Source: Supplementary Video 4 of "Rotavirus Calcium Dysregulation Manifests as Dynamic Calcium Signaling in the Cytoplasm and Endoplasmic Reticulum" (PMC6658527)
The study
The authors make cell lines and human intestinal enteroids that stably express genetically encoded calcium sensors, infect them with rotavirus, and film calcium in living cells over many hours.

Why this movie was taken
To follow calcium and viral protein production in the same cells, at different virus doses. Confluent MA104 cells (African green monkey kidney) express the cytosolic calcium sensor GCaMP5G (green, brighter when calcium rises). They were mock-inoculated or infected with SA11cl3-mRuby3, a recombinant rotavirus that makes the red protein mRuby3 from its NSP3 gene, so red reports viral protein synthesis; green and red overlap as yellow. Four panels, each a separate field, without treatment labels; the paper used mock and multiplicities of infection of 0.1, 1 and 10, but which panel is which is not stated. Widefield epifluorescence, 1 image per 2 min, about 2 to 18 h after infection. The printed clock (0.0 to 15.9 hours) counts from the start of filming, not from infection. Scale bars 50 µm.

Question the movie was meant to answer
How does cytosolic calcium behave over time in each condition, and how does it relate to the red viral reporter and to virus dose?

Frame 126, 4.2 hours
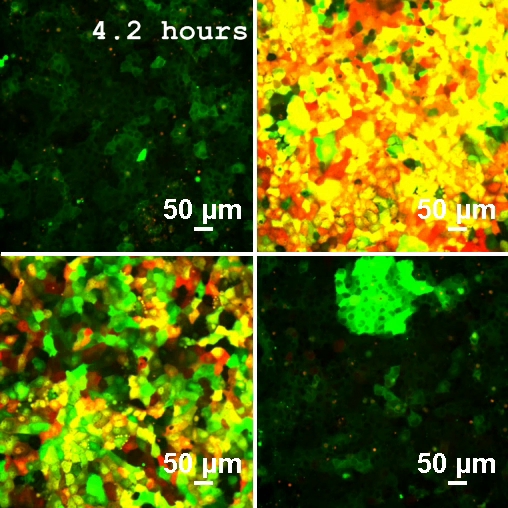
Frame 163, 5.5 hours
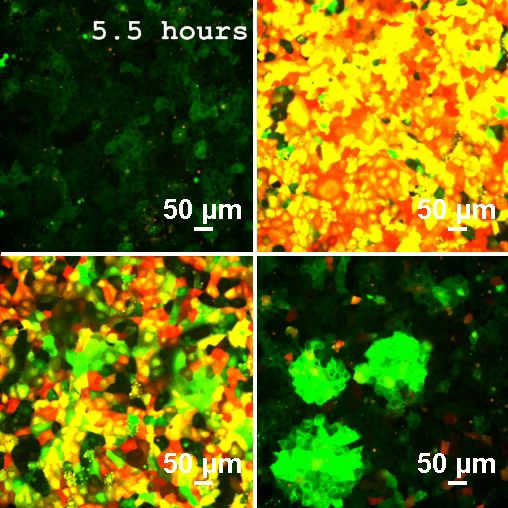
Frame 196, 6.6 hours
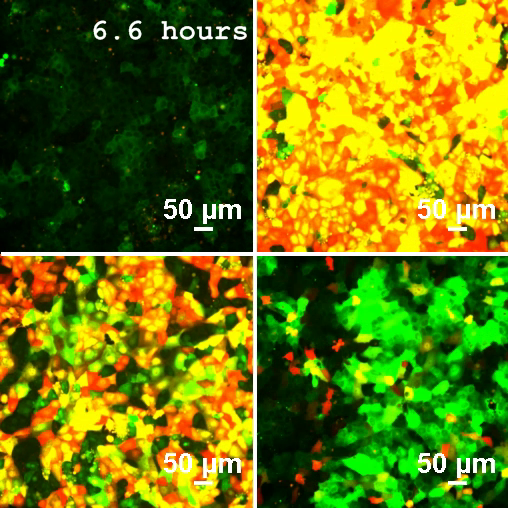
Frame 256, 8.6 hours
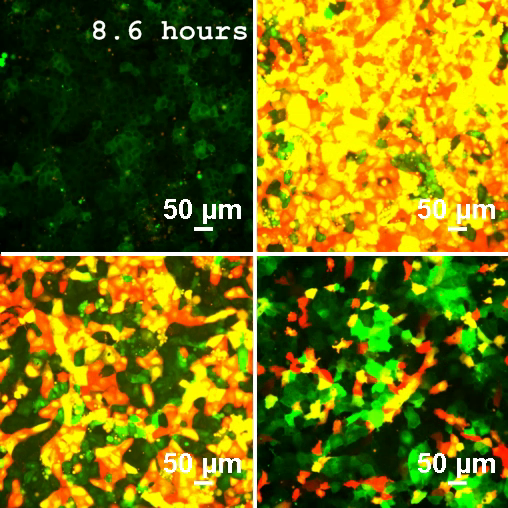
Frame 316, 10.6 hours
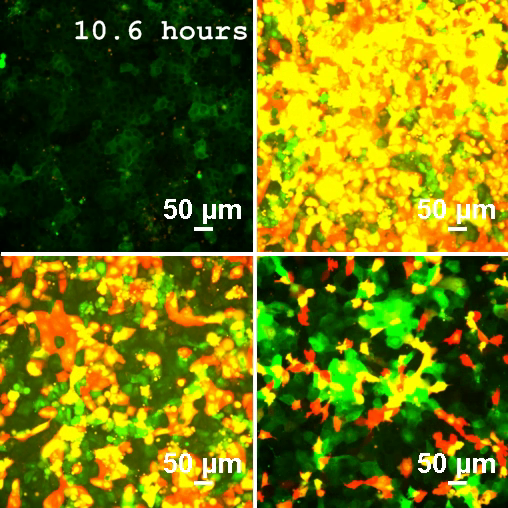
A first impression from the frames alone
The sheet ranked as the lower of the two dense doses loses its structure earlier and more completely. Frames: the upper-right sheet makes mRuby3 first and almost uniformly, yet stays packed to the end. The lower-left sheet starts later and less uniformly, but opens dim gaps by about 5.5-6.6 h. It then turns into strands and finally isolated round cells. Inference: if the dose ranking is right, retraction does not simply follow dose or reporter level. A mosaic of stronger and weaker cells could tear because neighbours pull unequally, while a uniformly infected sheet stays in balance. Very high dose could also slow execution of death. Alternatives are a different starting density or adhesion, a wrong panel ranking, or upper-right gaps hidden by bright haze.

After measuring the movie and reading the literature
Lower-dose sheet looks emptier; cause unresolved by display clipping
In one field per dose, the lower-dose rotavirus sheet shows more dark space than the high-dose sheet, but the high-dose sheet opens too, and clipped red brightness and weakly red living cells exaggerate a difference whose remainder has no tested cause.

What cannot be done comes first: the file has clipped red, no membrane or nuclear label and one field per dose, so neither a dose effect nor a mechanical cause can be tested.

The contrast is there. In the lower-left sheet dim spaces widen, cells draw into strands, and mostly round bodies remain; the upper-right panel stays fuller. Ranking them as MOI 1 and 10 fits reporter onset and the labelled layout of Video 2.

The upper-right sheet does not stay packed: its dim area rises from 7% at 6.6 h to 27% at the end, while the lower left goes from 42% to 63%. Relative to the red area left, the lower left still loses more, about 36% against 22%. 'Earlier' is mixed. Net dim area turns upward at similar times, and most lower-left dim patches at 5.5 h were flickering cells with little reporter. But once-red area is lost earlier there, 9.3% against 0.8% at 4.2 h.

Display matters. Red is clipped over 75% of the upper-right panel at 5.5 h against 18% of the lower left. I raised lower-left cell brightness over the upper-right haze. By the end, two of four factors (3.4 and 5) abolished the difference and two (1 and 2) did not; at 8.6 h none of four did (0.19-0.44 against 0.09). The measured brightness ratio fell from 5.4 to 3.4 before clipping made it unreadable, so the mature factor may be smaller. Clipping can thus explain the late contrast only if the high ratio persisted, and does not by itself explain the middle of the movie. Late or absent infection, cell movement and a slightly sparser field are ordinary candidates for the rest.

Mosaic tearing gains one point: upper-right losses lie beside weak cells more than chance (37% against 11%), which clipping could also produce. It loses two: at equal distance the lower left still loses more, and more variable neighbourhoods lose less. Slower loss at high dose is not excluded, and the sparsest sheet behaves like the lower left.

Fig. 3C of the paper shows larger dark spaces at MOI 1 and smaller holes at MOI 10, without comment in the passages read. Death of reporter-positive MA104 cells is published. None of four other movies opened can repeat the comparison. I conclude that the description is partly right, exaggerated by reading dim red as lost structure, and its explanation unsupported.

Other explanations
1) High dose slows loss of cells, about 15%. For: the residue at 6.6-8.6 h; within 60 frames of turning red, 15-29% of LL pixels were lost against 0.4-2% in UR, and LR resembles LL; a lysis delay at high multiplicity exists in an algal virus. Against: net dim area turns upward at similar times and green flicker fades together; clipping blocks measurement of loss in UR; one field each. No death marker, so untested.
2) Mosaic tearing, about 10%. For: of 2,142 UR pixels lost by 8.6 h, 37% lay within 5 px of cells weak at 5.0 h against 11% under 500 random shifts, p about 0.002 (later frames cut from output); loss falls with distance from weak cells in both sheets. Against: at 1-3 px LL still loses 0.46 against UR 0.23 by frame 470; more variable neighbourhoods lose less, not more (quartiles UR 0.133, 0.083, 0.061, 0.036; LL 0.344, 0.341, 0.335, 0.246). Clipping makes loss easier to see beside dim areas. No tension test exists here.
3) Lower starting density or adhesion in LL, about 15%. For: 16% fewer detected nuclei. Against: small, partly detection; most LL area lit green by about 4.3 h. Adhesion untested.
4) Wrong panel ranking, under 5%.

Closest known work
Nearest, PMC11854656 (opened): SA11 with an NSP3 fluorescent reporter in MA104; membrane ruffling and death 5-6 h after reporter is seen, around 12 hpi. Same: virus, cells, death of reporter-positive cells. Differs: MOI 0.012 or less for that result; the passages read do not compare sheet integrity at high doses. Left as new: only a possible inverse order between MOI 1 and 10, unreplicated.
PMC9763037 (opened): chlorovirus lysis 1.34 times later at multiplicity 10 than 1. Same dose direction as rival 1; algal host.
PMC10790754 (opened): same laboratory, SA11-mRuby; passages read give no dose-dependent retraction.
PMC9257086 (abstract only): bacterially infected cells squeezed out by neighbours, modelled.
PMC6606910 (abstract only): reporter viruses.

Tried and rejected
Fixed red threshold: rejected, haze floor rises to 120 in UR and 86 in LL. Requiring dim in both colours: too strict in hazy late frames; it falls in LL while cells are plainly round. Simple gain without separating haze: late floor reaches 249-255 at x3.4 and x5, so those late values are meaningless and not used. Matching Fig. 3 crops to a panel by eye: no convincing match. Gap area in Video 1: not measured, sensor too uneven. Survival by time of first red: LR like LL (53% and 48% of pixels first red at frames 200-260 lost within 250 frames), UR the outlier at 16%; counts for a dose effect as well as for clipping. My first version put clipping as main cause at 70%; lowered because the difference at 8.6 h survived every factor and the brightness ratio was falling.

